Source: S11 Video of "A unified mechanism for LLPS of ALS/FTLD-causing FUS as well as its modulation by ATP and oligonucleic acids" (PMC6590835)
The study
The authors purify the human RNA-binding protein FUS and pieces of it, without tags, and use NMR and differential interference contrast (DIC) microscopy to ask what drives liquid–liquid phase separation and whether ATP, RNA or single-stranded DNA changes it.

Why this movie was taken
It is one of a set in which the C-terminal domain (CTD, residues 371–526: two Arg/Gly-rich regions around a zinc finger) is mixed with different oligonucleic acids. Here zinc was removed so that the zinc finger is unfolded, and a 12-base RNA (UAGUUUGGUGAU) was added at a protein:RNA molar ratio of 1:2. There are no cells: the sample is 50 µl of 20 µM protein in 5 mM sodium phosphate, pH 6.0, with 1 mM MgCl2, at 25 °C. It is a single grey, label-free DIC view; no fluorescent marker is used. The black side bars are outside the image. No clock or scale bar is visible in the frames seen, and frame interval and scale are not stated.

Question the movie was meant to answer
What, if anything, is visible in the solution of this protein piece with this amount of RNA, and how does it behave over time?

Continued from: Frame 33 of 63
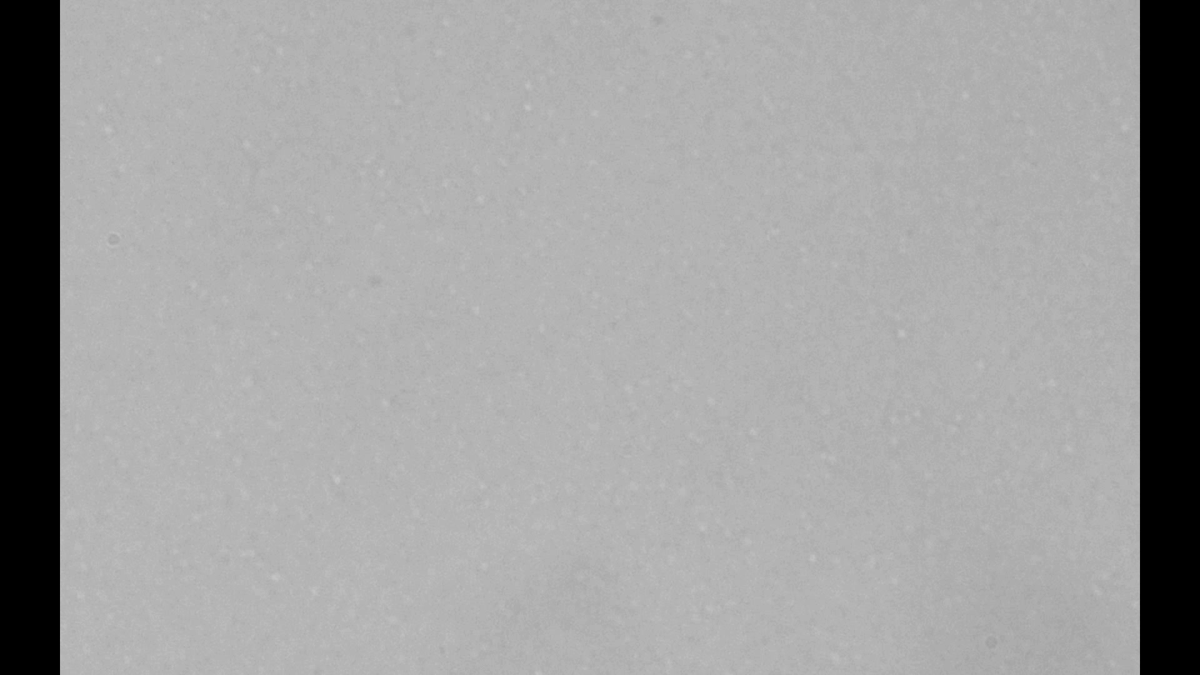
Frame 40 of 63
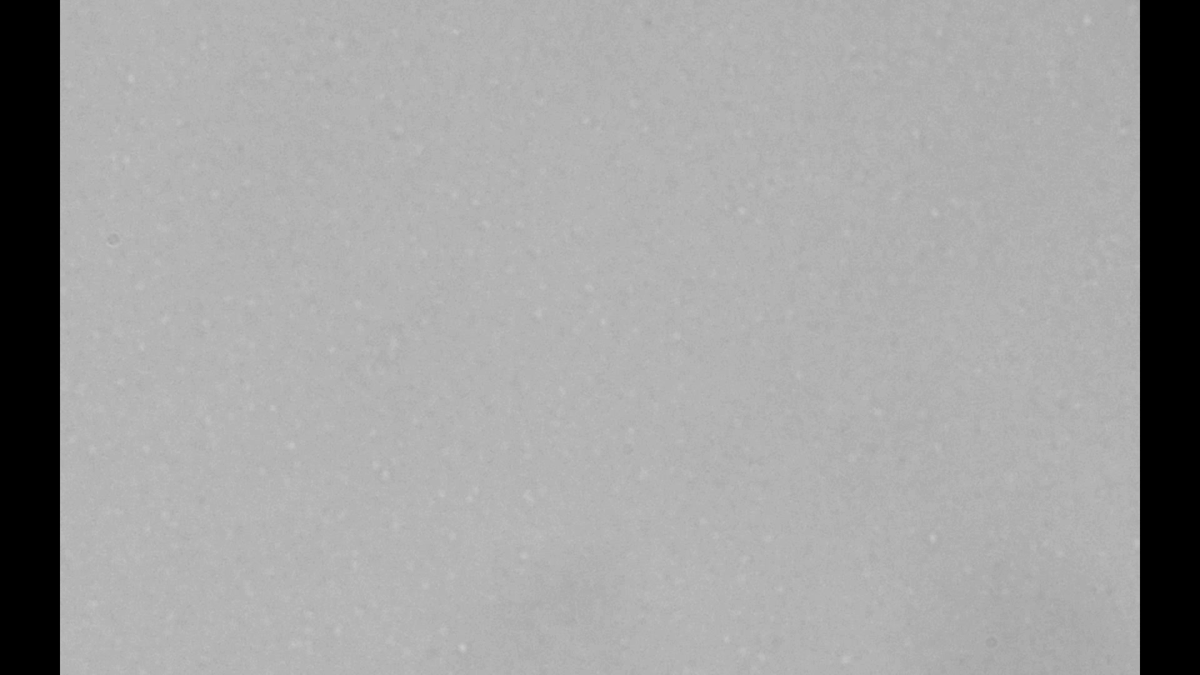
The CTD–RNA mixture remains a suspension of small, separate particles, but its relation to the focal plane has settled. From frame 33 on, the light specks no longer give way to dark ones: roughly a third reappear, still light, within about two widths in each new image, against hardly any in the poorest steps before. The one-way passage has therefore stopped or become too slow to see. No merging, clumping or lasting growth accompanies this, and there is no sign that the two-fold RNA excess is dissolving the particles.

With depth nearly steady, sideways motion can be read more directly. Neighbours take steps in mixed directions, as Brownian motion predicts, on top of a slight average drift down the view of about a third of a particle width per new image. The dark particle at the upper edge wanders by about its own width and partly back, and a light one near the right edge moves little. The dark one left of centre holds its place at first, then fades from view.

Because many ordinary specks now linger too, these slow particles need no attachment to glass, although nearby glass could still hinder some. Whether the particles are liquid or need RNA remains open.

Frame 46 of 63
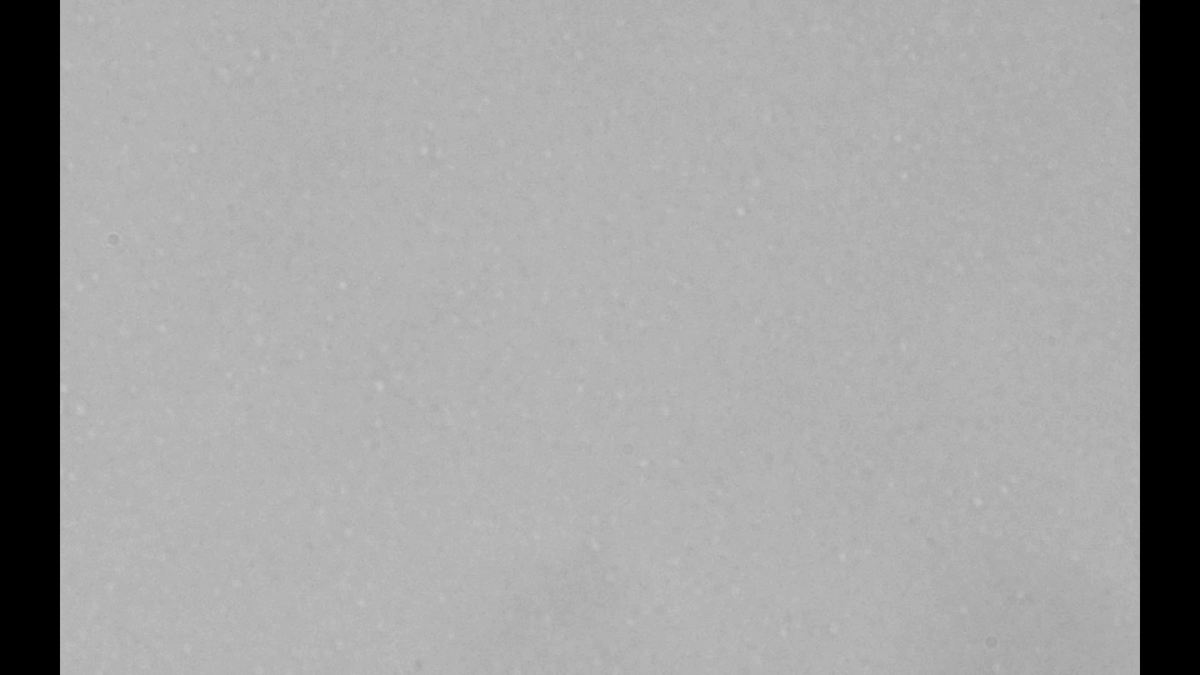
The CTD–RNA mixture remains a suspension of small, separate particles, with no merging, clumping or lasting growth. About a quarter of the light specks can be found again in each new image, still light, and practically none turn dark, so the suspension keeps a nearly steady depth. Slightly fewer specks stand out now, but focus alone could cause that, so it is not evidence that the two-fold RNA excess is dissolving them.

The best-tracked particle, a light one right of centre, moves by less than about one and a half of its own widths, then returns almost to its starting point. It stays light throughout, but so do most specks around it, so its constant depth reflects the whole suspension and not a tether of its own. A free particle can make such a short excursion and return by chance; loose attachment to glass is possible but not needed.

Farther right, two light particles remain several widths apart over these views without joining. They never touch, so this does not test whether they can fuse. The slow particles at the upper and right edges can no longer be identified. Whether the particles are liquid or need RNA remains open.

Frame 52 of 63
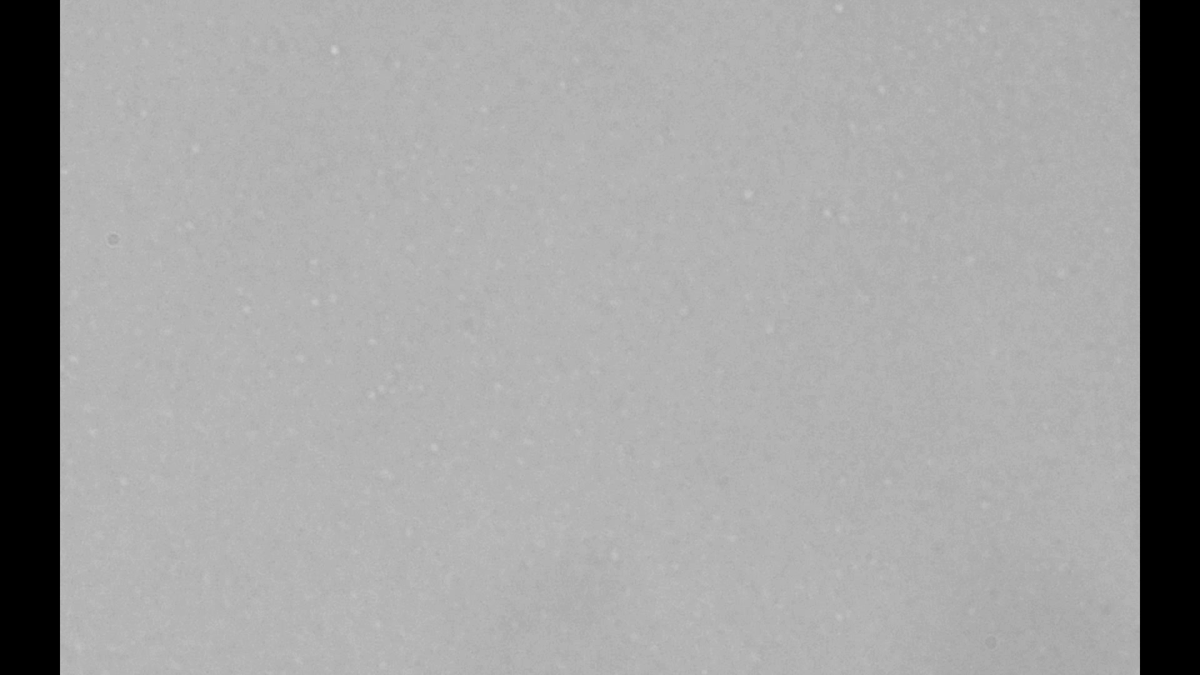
The CTD–RNA mixture remains a suspension of small, separate particles, with no clumping or lasting growth. Light specks keep their number, while only a handful of dark ones are left, so the two-fold RNA excess shows no sign of a general dissolution.

Right of centre, two light particles lie close together, move slightly farther apart, and then only the upper one is visible. Because the gap was widening, the lower one more likely left focus than fused. The upper one is probably a newcomer, not the particle I followed at frame 46. To their right, another pair draws a little closer but stays distinct, so again there is no clear contact to test fusion.

Many light particles keep their places to within a few widths. Their individual steps are mixed, as Brownian motion predicts, yet averaged over the field they share a small movement down the view, about a third of a width per new image. Slow flow or a drift of the sample would do this, and it is weaker than the random steps, so any single pair of tracks can hide it. Whether the particles are liquid or need RNA remains open.

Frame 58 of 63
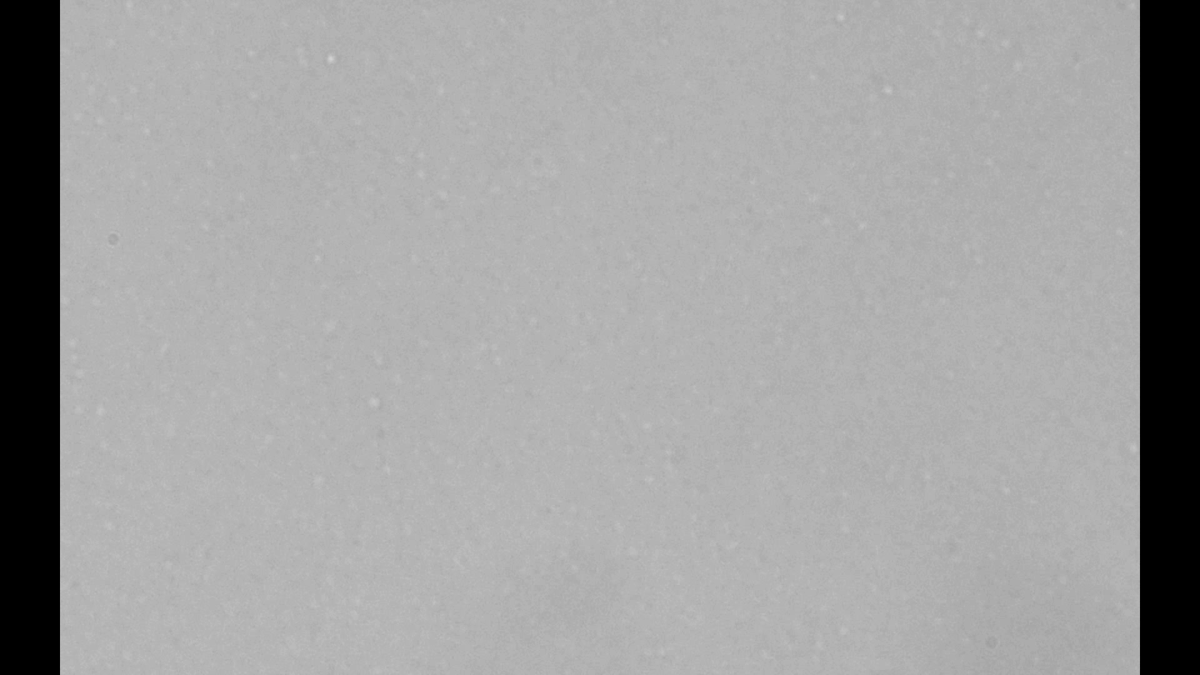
The CTD–RNA mixture remains a suspension of small particles, with no clumping, lasting growth or general loss that would suggest the two-fold RNA excess is dissolving them.

The closest approach I can point to so far is left of centre. Two light particles lie about two widths apart centre to centre, then a single elongated body occupies the spot, lying across the direction in which the pair was aligned, and finally there is one compact light particle with a faint dark speck beside it. Liquid droplets meeting and rounding up could look like this, but so could two particles overlapping at different depths, with one then leaving focus or reversing contrast. The survivor is neither clearly larger nor brighter, so fusion is not shown.

Single particles do not reveal the slight drift noted at frame 52: the bright upper-left one moves down by about one and a half widths and then almost stops, while one near the upper right ends a little to the right. Averaged over all light specks, however, the small downward movement continues. Nearly all specks stay light, so steady depth is a property of the whole suspension and not a sign that these two are held by glass. Liquidity and RNA dependence remain unresolved.

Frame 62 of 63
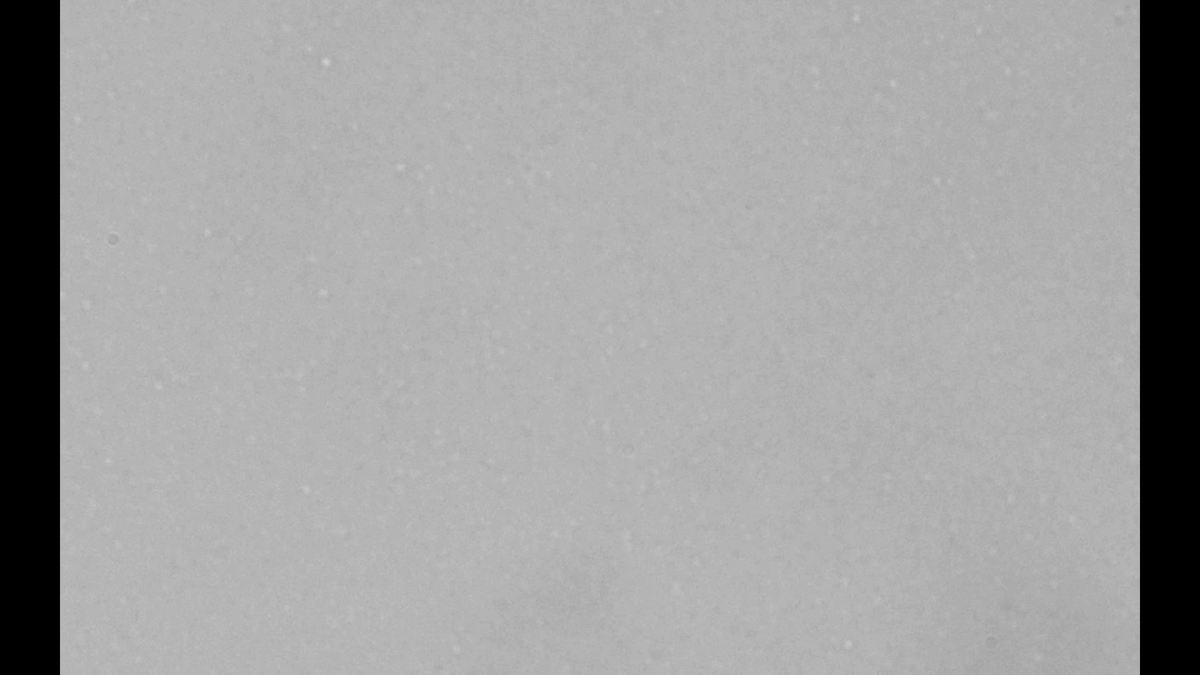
The CTD–RNA mixture reaches almost the end of the movie as a suspension of small particles, with no clumping or lasting growth. Light specks are now about 90 in view against roughly 120 at the start, with the same average width and brightness, whereas dark ones have fallen from about 65 to fewer than ten. Because the loss is mostly on one side of focus, a change in depth distribution or focus explains it better than excess RNA clearing the particles, though a small real loss cannot be excluded. The recording's real duration is unknown.

Three light particles near the top can be followed. The upper-left one ends slightly to the left, while the two toward the upper right end slightly to the right, one of them also moving up in the view. Such opposed steps of about one to two widths are independent Brownian motion. They do not cancel the weak drift, which is smaller than a single step and still shows as a downward average over the whole field.

The possible fusion product left of centre can no longer be identified, so that encounter cannot be tested by watching it round up or persist. Small protein–RNA condensates remain the likeliest identity, but liquidity is unproven, and whether they need RNA or an unfolded zinc finger requires matching controls.

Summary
The FUS CTD carries two Arg-rich stretches that can contact RNA at many points. Without zinc, its finger should be unfolded, so binding probably rests mainly on those arginines. In other work the CTD alone did not phase-separate, while RNA first induced its droplets and then dissolved them (PMC11346406).

Small particles are already dispersed at frame 1, so whatever formed them acted before the first view. The suspension then behaves in three stages. Up to frame 5 many specks can be traced from image to image. From frames 5 to 33 light specks repeatedly turn dark nearly in place while hardly any turn back, so the whole suspension probably passes one way through focus, by settling, rising or focus drift. From frame 33 to 62 depth is nearly steady: roughly a third or more of the light specks reappear in most new images, taking Brownian steps on top of a slight shared drift. Apparent swellings or fadings (frames 21–25 and 29–33) are better explained by defocus.

One close encounter (frames 52–58) might be fusion, but overlap explains it equally well. Light specks keep their average width and brightness to frame 62, while dark ones nearly vanish. Real time and size are unknown.

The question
Partly answered. With two 12-mer RNAs per zinc-free CTD, the solution contains tiny, suspended particles, neither large droplets nor a visibly clear solution. They are present at frames 1, 13, 25, 46 and 62, moving without coarsening, clumping or general disappearance. Small protein–RNA condensates are the likeliest identity, but small aggregates or contaminating particles remain possible. The fixed rings lie in the optics and do not count as droplets.

The companion recording of CTD with a folded finger and the same RNA ratio shows similar specks, so a folded finger is neither required for them nor prevents them. The zinc-free CTD with telomeric single-stranded DNA at 1:1 shows much larger droplets, if magnification is the same; this protein can therefore form obvious droplets with another partner. The movie does not show whether its particles are liquid, contain RNA or need it. Those answers need zinc-free CTD alone, RNA and buffer alone, and other ratios.

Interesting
1. Particles stay small despite continual motion. Excess RNA could charge their surfaces and slow fusion, or scarce material could make encounters rare. The lack of growth is fairly certain; either cause is a guess. Zeta potential and light scattering across RNA ratios and protein concentrations, with salt controls, would test this.

2. Bright particles turn dark one way only between frames 5 and 33, and then the crossing stops. The direction is well supported, because companion recordings show light-to-dark and dark-to-light changes in equal numbers. Whether the particles moved or the focus drifted is unknown, since nothing in view marks the glass. Timed focal stacks referenced to glass-bound beads would distinguish them.

3. Dark specks fall from about 65 to fewer than ten in view, while light ones fall only from about 120 to 90. One side of focus may have emptied, as near a boundary, or the optical setting changed; dissolution should reduce both. The one-sided loss is certain, its cause a guess. The same focal stacks, with counts at each depth, would test it.

